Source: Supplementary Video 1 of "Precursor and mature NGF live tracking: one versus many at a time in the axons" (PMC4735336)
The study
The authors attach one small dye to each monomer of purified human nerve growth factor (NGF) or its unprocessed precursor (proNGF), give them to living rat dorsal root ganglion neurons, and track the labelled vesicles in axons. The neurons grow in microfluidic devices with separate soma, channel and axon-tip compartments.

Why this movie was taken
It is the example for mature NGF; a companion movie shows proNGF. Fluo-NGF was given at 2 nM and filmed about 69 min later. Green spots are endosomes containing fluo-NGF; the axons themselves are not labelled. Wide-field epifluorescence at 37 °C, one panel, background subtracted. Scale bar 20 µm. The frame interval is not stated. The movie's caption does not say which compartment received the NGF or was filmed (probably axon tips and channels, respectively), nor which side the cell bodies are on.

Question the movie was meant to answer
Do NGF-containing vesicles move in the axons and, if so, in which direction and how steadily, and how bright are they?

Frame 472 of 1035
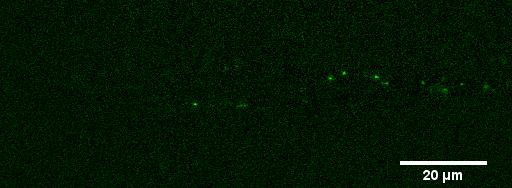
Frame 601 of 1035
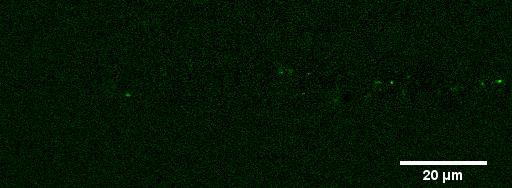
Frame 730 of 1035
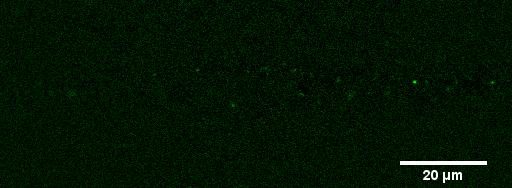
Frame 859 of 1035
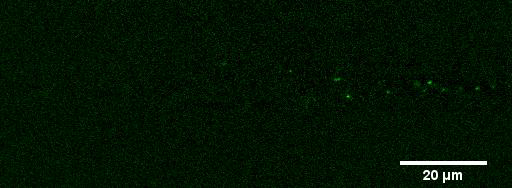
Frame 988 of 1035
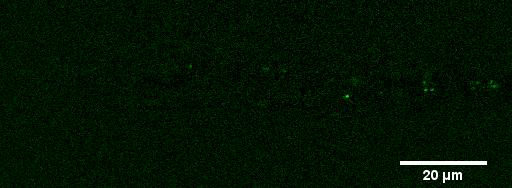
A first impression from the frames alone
A recurrent pause-and-reversal zone on the upper path, used by successive NGF endosomes. The notes treat these events separately, but they fall within a few micrometres along the axon. A dim endosome stops here near frame 480 before its outward run. The bright endosome creeps here at about frames 730-773. The overlapping pair splits here near frame 845, and its hazy member stays about 60 frames. The returning bright endosome halts about 2 µm away from frame 891 to at least 1003. The last pair separates in opposite directions here from about frame 1009. Earlier cargo (about frames 244-384) crossed the same stretch without a comparable halt. This suggests a local feature acting on the cargo, and perhaps one that appeared or strengthened during filming. Known obstacles include microtubule ends, mitochondria, branch points and axon crossings. Which of these applies, and whether all the endosomes share one axon, is inference.

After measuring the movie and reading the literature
Vesicles often stop along one axon stretch
Six of 13 tracked growth-factor vesicles on one thin path stopped within the same roughly 5-micrometre stretch, three of them early in the movie and only one turning back, so this is at most a weak stopping place and not a shown barrier or reversal point.

The first reader proposed that one 2-3 µm stretch of the upper path repeatedly stops and reverses NGF endosomes, and appeared or strengthened during filming. The deciding tests, axon and cytoskeleton labels or longer filming of this axon, cannot be run here. What can be asked is whether the stops share a place, a lane and a start time.

Several events are real. A bright vesicle creeps at x 410-413 around frames 730-773; another reverses at x 419 (frame 841), runs outward, returns and halts at x 424 for about 10 s; a hazy one sits at x 413 until about frame 925.

Others do not belong. The dim endosome turning outward near frame 480 does so about 12 µm from the edge, not 20-24. The final 'pair' occupies separate lanes about 1.7 µm apart. The hazy vesicle lies 0.5 µm lower than an earlier one paused at the same x and is blurred, so it may be in another fibre or depth.

Earlier cargo did not pass freely: within the cited interval two vesicles halted at x 422-427, one for about 6 s. On the middle lane, 6 of 13 tracks paused in the stretch, 3 of 10 early and 3 of 3 late; 1 of 13 reversed. The late excess points the reader's way but rests on three tracks, two of them companions (Fisher about 0.07).

Is the stretch special? Shuffling pauses along their own paths predicts about two pausing vesicles, not six (p 0.003-0.004), but that window was chosen from these events. With a sliding window, p ranges over 0.06-0.38 at 2.5 µm and 0.005-0.09 at 4.6 µm, depending on the pause threshold; counting companions once removes significance, while a fixed window widened to 405-428 stays enriched. The reader's window, applied to the early half as a hold-out, gives 3 against 1.4 (p 0.14). A planted 2.5 µm cluster of five is found in 93% of trials, a 4.6 µm one in only 58-75%, so a weak, broad stretch is not excluded. A shared reversal zone has one reversal behind it and is unsupported.

The proNGF movie shows no significant clustering. The paper describes stop-and-go motion and short backward steps but maps no pause positions in its text or in Figs 2-4 and Supplementary Figs 2-3. Recurrent pause positions at microtubule ends are in print, as are neurotrophin pauses attributed to local structures.

Most likely (about 65%) this is ordinary stop-and-go transport on crowded lanes. Its cause is untested, and the count covers one lane of one movie.

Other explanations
1. A persistent, weak pause-prone stretch on the middle lane (microtubule ends, varicosity, mitochondrion, axon contact), about 20-25%. For: the enrichment above; stops in both halves (3 of 10 early, 3 of 3 late); a faint static spot at x 421, y 79 in the first quarter. Against: fails the free-window, companion-merged test and the early hold-out (p 0.14), although the test is only 58-75% sensitive to a 4.6 µm cluster; the spot is gone by about frame 360 while pauses continue.
2. A feature that appeared or strengthened during filming (the reader's view), about 10%. For: 3 of 3 late against 3 of 10 early tracks pause, and the one reversal is late (Fisher about 0.07). Against: three early stops there, one about 6 s, so it did not first appear late; three late tracks, two of them companions, cannot show strengthening.
3. Vesicle-vesicle hold-up: companions pause together (41 with 52; 111 with 109), about 20%, may overlap with the others. Against: 111 and 109 pause 11 px (2.5 µm) apart, 2 px apart in y.
4. Imaging artefact (drift, repeated frames, bleaching), below 2%. Neighbours move while these stop; no duplicate frames; the reference spots' 50-frame mean y wanders by up to about 1.8 px for the fading early spot and 0.5 px for the late one, far too little to make 3-10 s stops.

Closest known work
Nearest: PMC7873188 (opened, passages): C. elegans synaptic vesicle precursors repeatedly pause at fixed axonal positions taken as microtubule ends, with other cargo traversing; reversals only slightly raised there. Same: shared pause positions on kymographs. Differs: organism and cargo; they required at least 10 traversing and 5 pausing vesicles per site, whereas here there are 6 full crossings and 6 pausing tracks. Left as new: at most one unproven site for NGF cargo.
PMC9008462 (opened, passages): QD-BDNF in DRG axons in microfluidic channels; runs, pauses, rare temporary reversals; cites Chowdary 2012 (not opened) for NGF endosome pauses attributed to local axonal structures.
PMC10645962 (opened, passages): blocked roads, jams at cytoskeletal crossings, cargos in tandem; not an axonal NGF study.
PMC4735336 (source, opened): stop-and-go and short backward steps; no site map.
PMC10662051 (abstract from search only): runs, pauses, reversals in a minimal motor system.

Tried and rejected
Whole upper-band kymograph merges lanes and exaggerates clustering; replaced by lane-separated ones. Static structure in time-median images: a faint spot at (421,79), fading by about frame 360, others elsewhere; not a convincing obstacle. Increase after frame 472: 3 of 3 against 3 of 10 tracks, suggestive but not significant. Top and lower lanes: no enrichment in the zone (p 0.3 and 0.7). proNGF movie: sparse and mixed. Reversals elsewhere: 11 detected at x 345-505 over all lanes, only one in the middle-lane zone. Limits: every second frame; automated linking with identity swaps near x 450-480 (the dim reversing cargo is joined to bright trk99) and fragmented early tracks; few events; power measured without companion merging. Tests that cannot be run: imaging axon outline, microtubule ends or mitochondria, and longer filming of the same axon.

